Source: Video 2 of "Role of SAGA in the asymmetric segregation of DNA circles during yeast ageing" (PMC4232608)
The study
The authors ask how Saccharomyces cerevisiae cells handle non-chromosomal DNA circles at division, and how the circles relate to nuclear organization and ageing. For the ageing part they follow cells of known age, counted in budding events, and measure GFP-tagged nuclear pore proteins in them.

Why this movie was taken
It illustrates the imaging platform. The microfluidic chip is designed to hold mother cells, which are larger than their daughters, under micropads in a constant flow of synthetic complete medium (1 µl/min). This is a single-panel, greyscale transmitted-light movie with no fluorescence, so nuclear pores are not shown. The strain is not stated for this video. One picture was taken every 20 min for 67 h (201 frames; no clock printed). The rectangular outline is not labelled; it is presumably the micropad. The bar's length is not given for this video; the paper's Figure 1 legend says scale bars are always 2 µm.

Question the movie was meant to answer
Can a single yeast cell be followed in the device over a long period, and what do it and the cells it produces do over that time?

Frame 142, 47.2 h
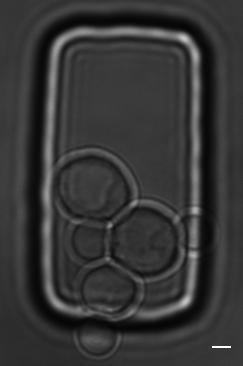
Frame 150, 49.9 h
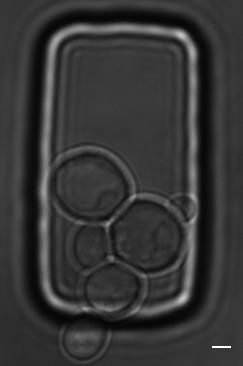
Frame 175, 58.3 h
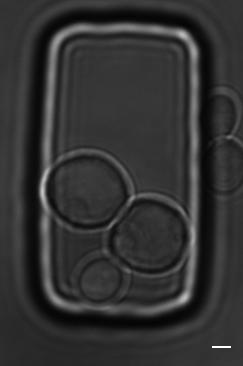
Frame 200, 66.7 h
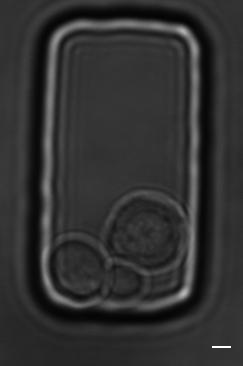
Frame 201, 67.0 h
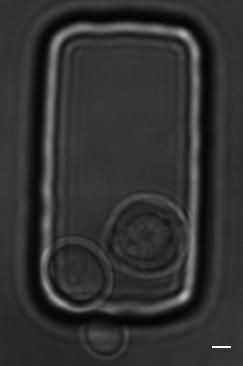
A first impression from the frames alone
Founder collapses within about an hour, without steady slowing and soon after a normal-looking bud. Seen: her interior is even at 58.3-58.6 h. At 59.0-59.3 h a smooth body about 6 µm across lies off-centre, leaving a crescent beside it under the wall. By 59.6 h the interior is coarse, and it never recovers. Her last likely bud emerged at 57.3 h and looked round and healthy. Known: in other work budding usually slows over the last several divisions. Inference: she ends by sudden rupture of a giant vacuole or retraction of the protoplast, rather than by a long terminal arrest. This is one cell, with no viability dye.

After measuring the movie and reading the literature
One old yeast mother dies within an hour
One trapped yeast mother (1 of 1 death filmed), after about 29 daughters, goes from a normal-looking to a disorganised, non-budding interior in 20 to 60 minutes, apparently about one cell cycle after her last bud appeared, although one or two of her last cycles were lengthened.

What could not be tested comes first: there is one death (1 of 1 filmed), no dye, no membrane marker, and no second ageing movie. The cause is therefore open.

The event itself is real. Up to frame 176 (58.3 h) the founder's interior is even. At 177-178 a smooth bright body lies inside a dark rim and crescent; at 179 (59.3 h) the content is coarse, and no bud that I can assign to her follows in the remaining 7.3 h. Her core brightens by 5 grey levels at 177 and its texture climbs from 2.0-3.7 to 8.5 at 180, while the equally large neighbour and the background do not change. Texture at 177-178 alone is weak evidence, since the living neighbour once reached 4.5.

What fails is uncertain. Smooth round bodies come and go harmlessly in both mothers earlier, and aged yeast have enlarged vacuoles, so the body may be a vacuole that then loses its boundary. A dense particle appearing at 179 and moving by up to about 2 um before settling would fit mixing of contents. But the dark rim and a bright centre of nearly the same size persist afterwards, which suits retraction of the whole protoplast just as well. I hold the two nearly equal.

The timing claim must be trimmed. The last bud is first seen at 172 (57.0 h), looks round, and apparently goes on to bud, so collapse begins about 100 min after it emerged. Yet 2 of the last 7 intervals were long: 180 min, which may hide a bud, and 160 min, the last; the other 5 were 80-110 min. There is no steady trend, but slowing at the very end is not excluded. Parentage is judged by contact; if that bud was a neighbour's, the gap is about 4.3 h.

The paper already says this cell reaches age 29 and dies; my rough count of about 30 agrees. The passages I read and Figure 9 do not show how. Figures 10 and 11 were not opened. The nearest paper opened reports late slowing in 215 mothers and a striking change of appearance at death; another reports variable slowing over the last 5-6 buds. Fast visible death is thus ordinary. What is left is a two-frame intermediate stage in one cell: worth imaging with a vacuole-membrane marker and a viability dye, but an anecdote until then.

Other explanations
1. Plasma-membrane failure with retraction of the whole protoplast from the wall. For: dark rim inside an unchanged wall; rim and bright centre persist for hours after 179. Against: material lies in the crescent at 177-178, resembling displaced cytoplasm. About 0.40; not separable from vacuole rupture in one brightfield plane.
2. 177-178 shows only an ordinary large vacuole, and death starts at 179. For: reversible smooth bodies earlier; texture at 177-178 scarcely exceeds the living neighbour's maximum (4.48). Against: core mean jump of 5 grey levels at 177 and a rim wider, by eye, than in the earlier frames compared. About 0.25, overlapping with the others.
3. Focus or medium disturbance. Against: neighbour and background unaffected. <0.03.
4. Mechanical or imaging damage. Methods give fluorescence at 48 and 64 h in ageing experiments, use here unstated; the collapse at 58.7 h matches neither. Not tested. About 0.07.
5. A longer unseen arrest: the 172 bud belonged to a neighbour. Its parentage is judged by contact, and a left cell that touched it is lost at 173. Then the founder's last bud is about frame 164, 4.3 h before collapse. About 0.12.

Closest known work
Nearest: PMC11657196 (opened in passages): 215 mothers on chip, cycle about 90 min with a marked increase in the final buds; death 'is marked by a remarkable phenotypic alteration, with cells becoming flattened'. Same: sudden visible change used as the sign of death. Left as new: only the intermediate picture of a bright body in a dark rim, in one cell.
PMC3493551 (opened): budding interval and its variation rise from 5-6 buds before death. Differs: population average; here 2 of the last 7 intervals are long without a trend, which its reported variation may cover.
PMC7556870 (opened): enlarged vacuoles in aged cells, and heterogeneity in senescence; no collapse sequence in the passages read.
PMC4140606 (opened): review of apoptotic and necrotic death in ageing yeast.
PMC5332158 (opened): fission yeast die without classic ageing hallmarks; another organism.
PMC7968698 (opened): mentions a transparent senescent or dead cell only.
Lee 2012 (this chip) and Fehrmann 2013 were not found as openable papers and may hold a closer precedent.

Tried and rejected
Artefact checks and same-pad neighbour control: no artefact found. Whole-life bud count: usable for the total, not for every interval, because left-side buds touch both mothers. Upper mother as a second death: lost between 187 and 188, most simply washed out. Bright-area size as proof of body loss: rejected, it stays at 46-50 px after 179. Late texture as proof of death: rejected, it returns to 3.5-4.5. Particle positions after 192: discarded, the minimum jumps between faint features. Rim width in earlier frames was compared by eye only. Video 1: unsuitable. Ten searches (nine numbered calls) gave no closer match on vacuolar lysis, ageing modes or last-division timing.

